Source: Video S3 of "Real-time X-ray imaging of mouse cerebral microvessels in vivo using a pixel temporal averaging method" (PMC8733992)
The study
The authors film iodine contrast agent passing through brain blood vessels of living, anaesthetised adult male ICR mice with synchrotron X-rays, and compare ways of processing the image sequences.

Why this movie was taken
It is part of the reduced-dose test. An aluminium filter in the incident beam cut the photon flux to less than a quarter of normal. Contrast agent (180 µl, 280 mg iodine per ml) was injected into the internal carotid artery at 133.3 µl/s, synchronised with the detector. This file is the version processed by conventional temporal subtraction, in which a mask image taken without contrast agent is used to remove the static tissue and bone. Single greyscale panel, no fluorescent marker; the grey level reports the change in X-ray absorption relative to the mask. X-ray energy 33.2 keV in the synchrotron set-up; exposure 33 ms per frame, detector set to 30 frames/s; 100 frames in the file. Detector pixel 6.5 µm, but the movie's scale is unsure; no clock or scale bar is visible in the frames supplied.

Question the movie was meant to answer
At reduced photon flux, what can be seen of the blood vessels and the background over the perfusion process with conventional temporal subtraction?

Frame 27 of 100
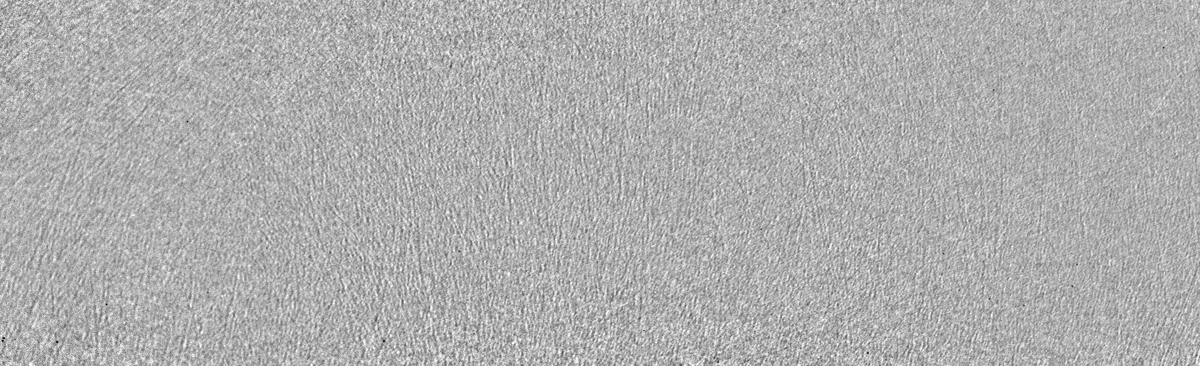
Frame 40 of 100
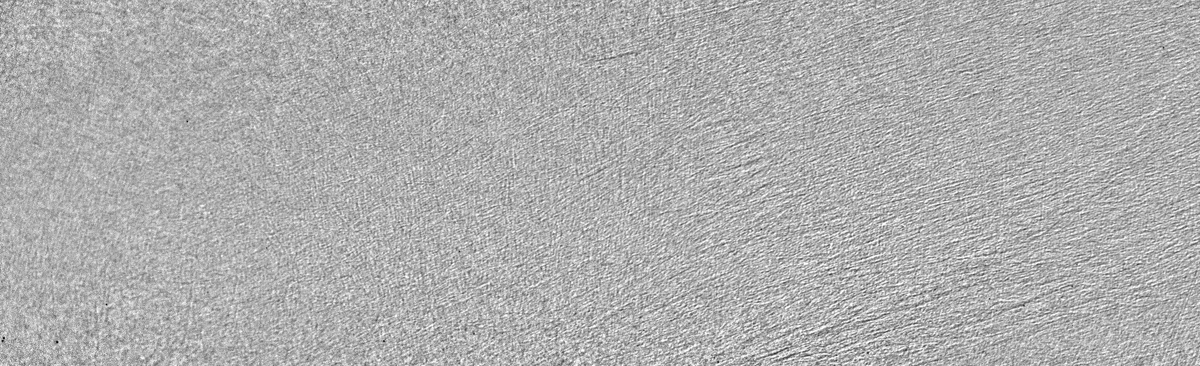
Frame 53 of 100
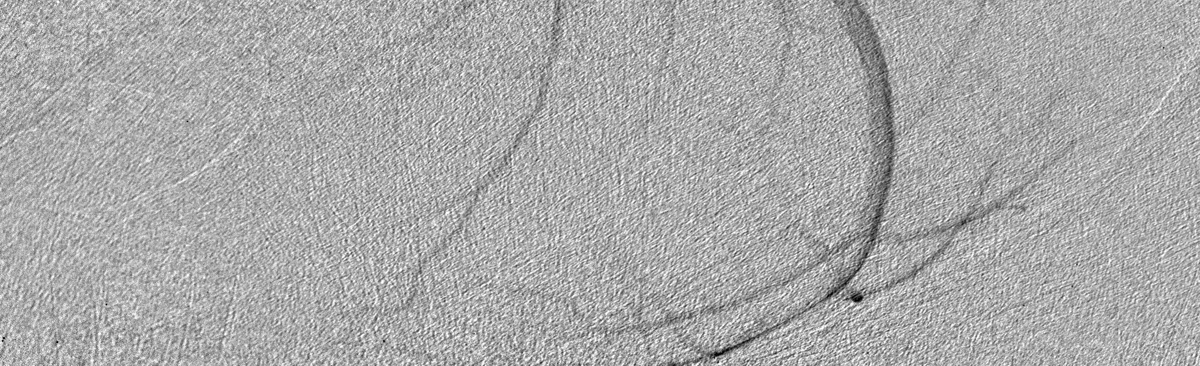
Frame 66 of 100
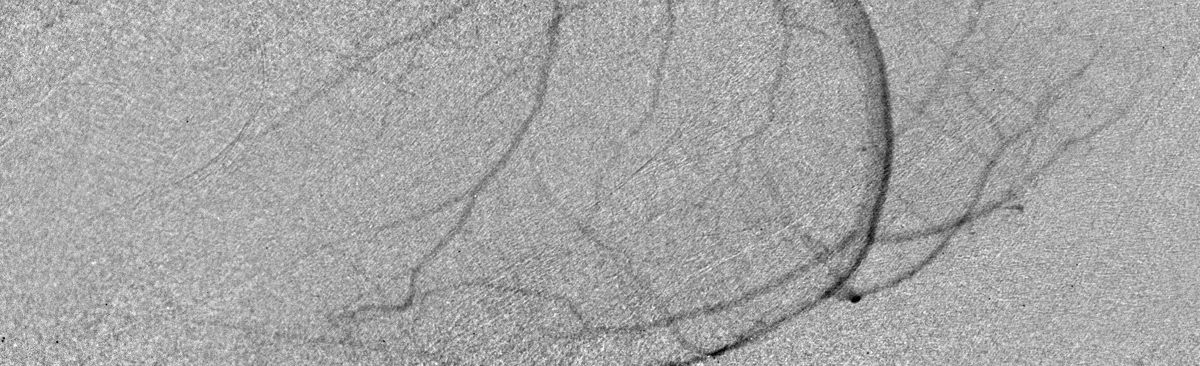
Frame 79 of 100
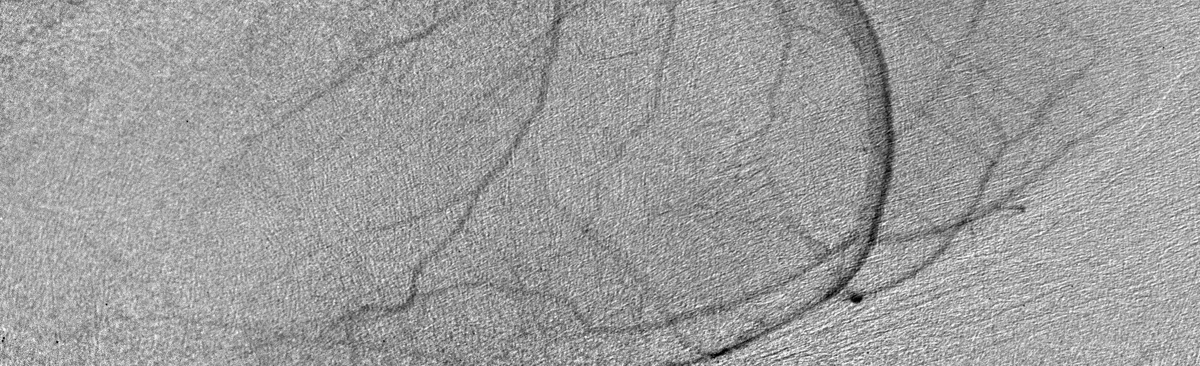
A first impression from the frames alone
A possible artery-to-artery collateral that appears to fill from both ends. Seen: the paler branch fills away from the trunk's bend (49-53) while the slender artery fills down to its own sharp bend (53-57). A thin arch between them is faint at 53-54, and the path looks continuous by 60-68. Known: mice have pial collaterals joining neighbouring cerebral artery territories, often narrow and tortuous. Inference: the arch could be such a connection, with two contrast fronts meeting within it. If so, this reduced-flux run would show a functional watershed, which the earlier notes do not consider. A crossing in projection could look the same.

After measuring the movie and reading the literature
Arching brain artery fills mainly from one end
In one X-ray run of one mouse, contrast agent moved along a small arching brain artery from the large trunk towards its far end, so no mid-arch meeting of two streams was found; whether the arch joins the neighbouring artery at its far tip cannot be settled from one flat view.

This concerns one arch, in one run, in one mouse, with no independent repeat. The decisive anatomical test, a second viewing angle or a vessel cast, is not available, so a join cannot be told from a crossing.

When iodine enters this mouse's brain arteries, a large trunk fills first. A paler branch leaves the trunk's bend and runs left. A slender artery descends further left and turns sharply. A thin arch seems to link them, and the first reader asked whether it fills from both ends, as a collateral might.

The arch is real. Averaged frames show a continuous line from the paler branch to within a few pixels of the slender artery, with a faint stub across the gap and a side branch descending there. Fig. 6c of the source paper shows the same.

Filling from both ends towards the middle is not there. With masks matched for breathing, half-arrival rises in 7 of 8 steps along the arch, from frame 50.8 to 58.7, and the leftmost window is last. The temporally averaged version of the same run also gives 7 of 8. The slender artery's bend is already full by 52-53. Synthetic meetings at four mid-arch sites never reproduced the observed late left end (0 of 30 runs each), so a mid-arch meeting would have been seen. One measurement weakens the graded rise: with distant background boxes the middle of the arch looks flat, though still without a mid-arch maximum.

The left tip stays open. The same test has no power left of about x460. There the junction and lower side branch arrive earlier (56.4-57.0) than the neighbouring arch (59.6), which favours a second inflow; but the stub, which would carry it, fits late (59.8), and the arch segment nearest the junction does not differ clearly from it. Several vessels overlap within a few pixels. I give a true meeting there about one chance in four to five.

Seen: the order of arrival. Untested: whether the vessels join, the pressures, and whether the forced injection altered the pattern. That the arch is simply the distal part of the paler branch, slowing as it thins, is inference.

The source paper pictures the arch and plots contrast-to-noise for this run, but reports no filling order or collateral. Low, bidirectional flow in native rodent collaterals is already described (PMC9232412; PMC10621965), and synchrotron angiography has followed collaterals after occlusion (PMC6691378). What is left is one vessel's arrival profile.

Verdict: a real arch, filled mainly from one side. The mid-arch watershed is not supported; a join at the tip is unproven.

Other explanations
1. Fronts meeting mid-arch, as proposed. For: both parents fill before the arch. Against: checks exclude a meeting at x>=482. About 3%.

2. True join with fronts meeting at the far left end (x about 430-460). For: stub visible, and Fig. 6c looks continuous with the slender artery; junction earlier than arch x441-455 by 3.5 [1.7,5.5]; arch x441-455 is later than the side branch at y312-323 (59.6 v 57.0), where the one-ended synthetic gives -2.3 ± 0.4 and the converging one +0.7 ± 0.5. Against: the stub fits late (59.8), where an inflow should be early; arch x429-441 minus junction is only 1.6 [-1.1,4.1]; three vessels overlap; the power test cannot separate this from one-ended filling. About 25%.

3. Projection crossing with no join. For: single view; early slender artery beside a late arch end. Against: visible stub, Fig. 6c. About 35%. Compatible with the best explanation, as is a real join carrying no measurable inflow (about 35%).

4. Motion or mask artefact. Same order with matched masks and in S4. Under 3%.

5. Vein. Filling follows on from an artery and precedes the parenchymal blush. About 2%.

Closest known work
Nearest: PMC9232412 (passages read), a review stating that rodent leptomeningeal anastomoses normally carry low, intermittent, bidirectional flow. Same idea; it does not show contrast arrival order along one vessel.

PMC10621965 (passages read): mouse MCA-ACA collateral simulations built on in vivo data; low residual baseline flow and a watershed line that shifts on occlusion. Modelled, not X-ray.

PMC6691378 (passages read): synchrotron angiography of rodent collaterals after MCA occlusion. Same modality and facility; occlusion model.

PMC3295810 and PMC8980479 (passages read): native pial collateral genetics and anatomy. PMC10519592 (passages read): a model of anastomoses. PMC8733992: source.

Left as new: only the arrival profile of this one arch, which shows mostly one-sided filling.

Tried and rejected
Single-frame reading: breathing stripes make the arch appear patchily at 53-55; averaging and matched masks remove this.

Remote background boxes: gave a flat S3 mid-arch (55.1-55.4) and a jump to 60-61 at x442-468, probably blush bias; reported because it weakens the graded slope.

Point sampling of stub and junction: contaminated by the wide slender artery. Template unmixing with synthetic controls: left-end times still disagree, and its error bars omit vessel overlap.

First synthetic control tested one meeting position only; a check tested seven and shows no power left of x about 460.

S4 not counted as a repeat. S2 arrival map gave no comparable arch. No stereo view or cast is available.

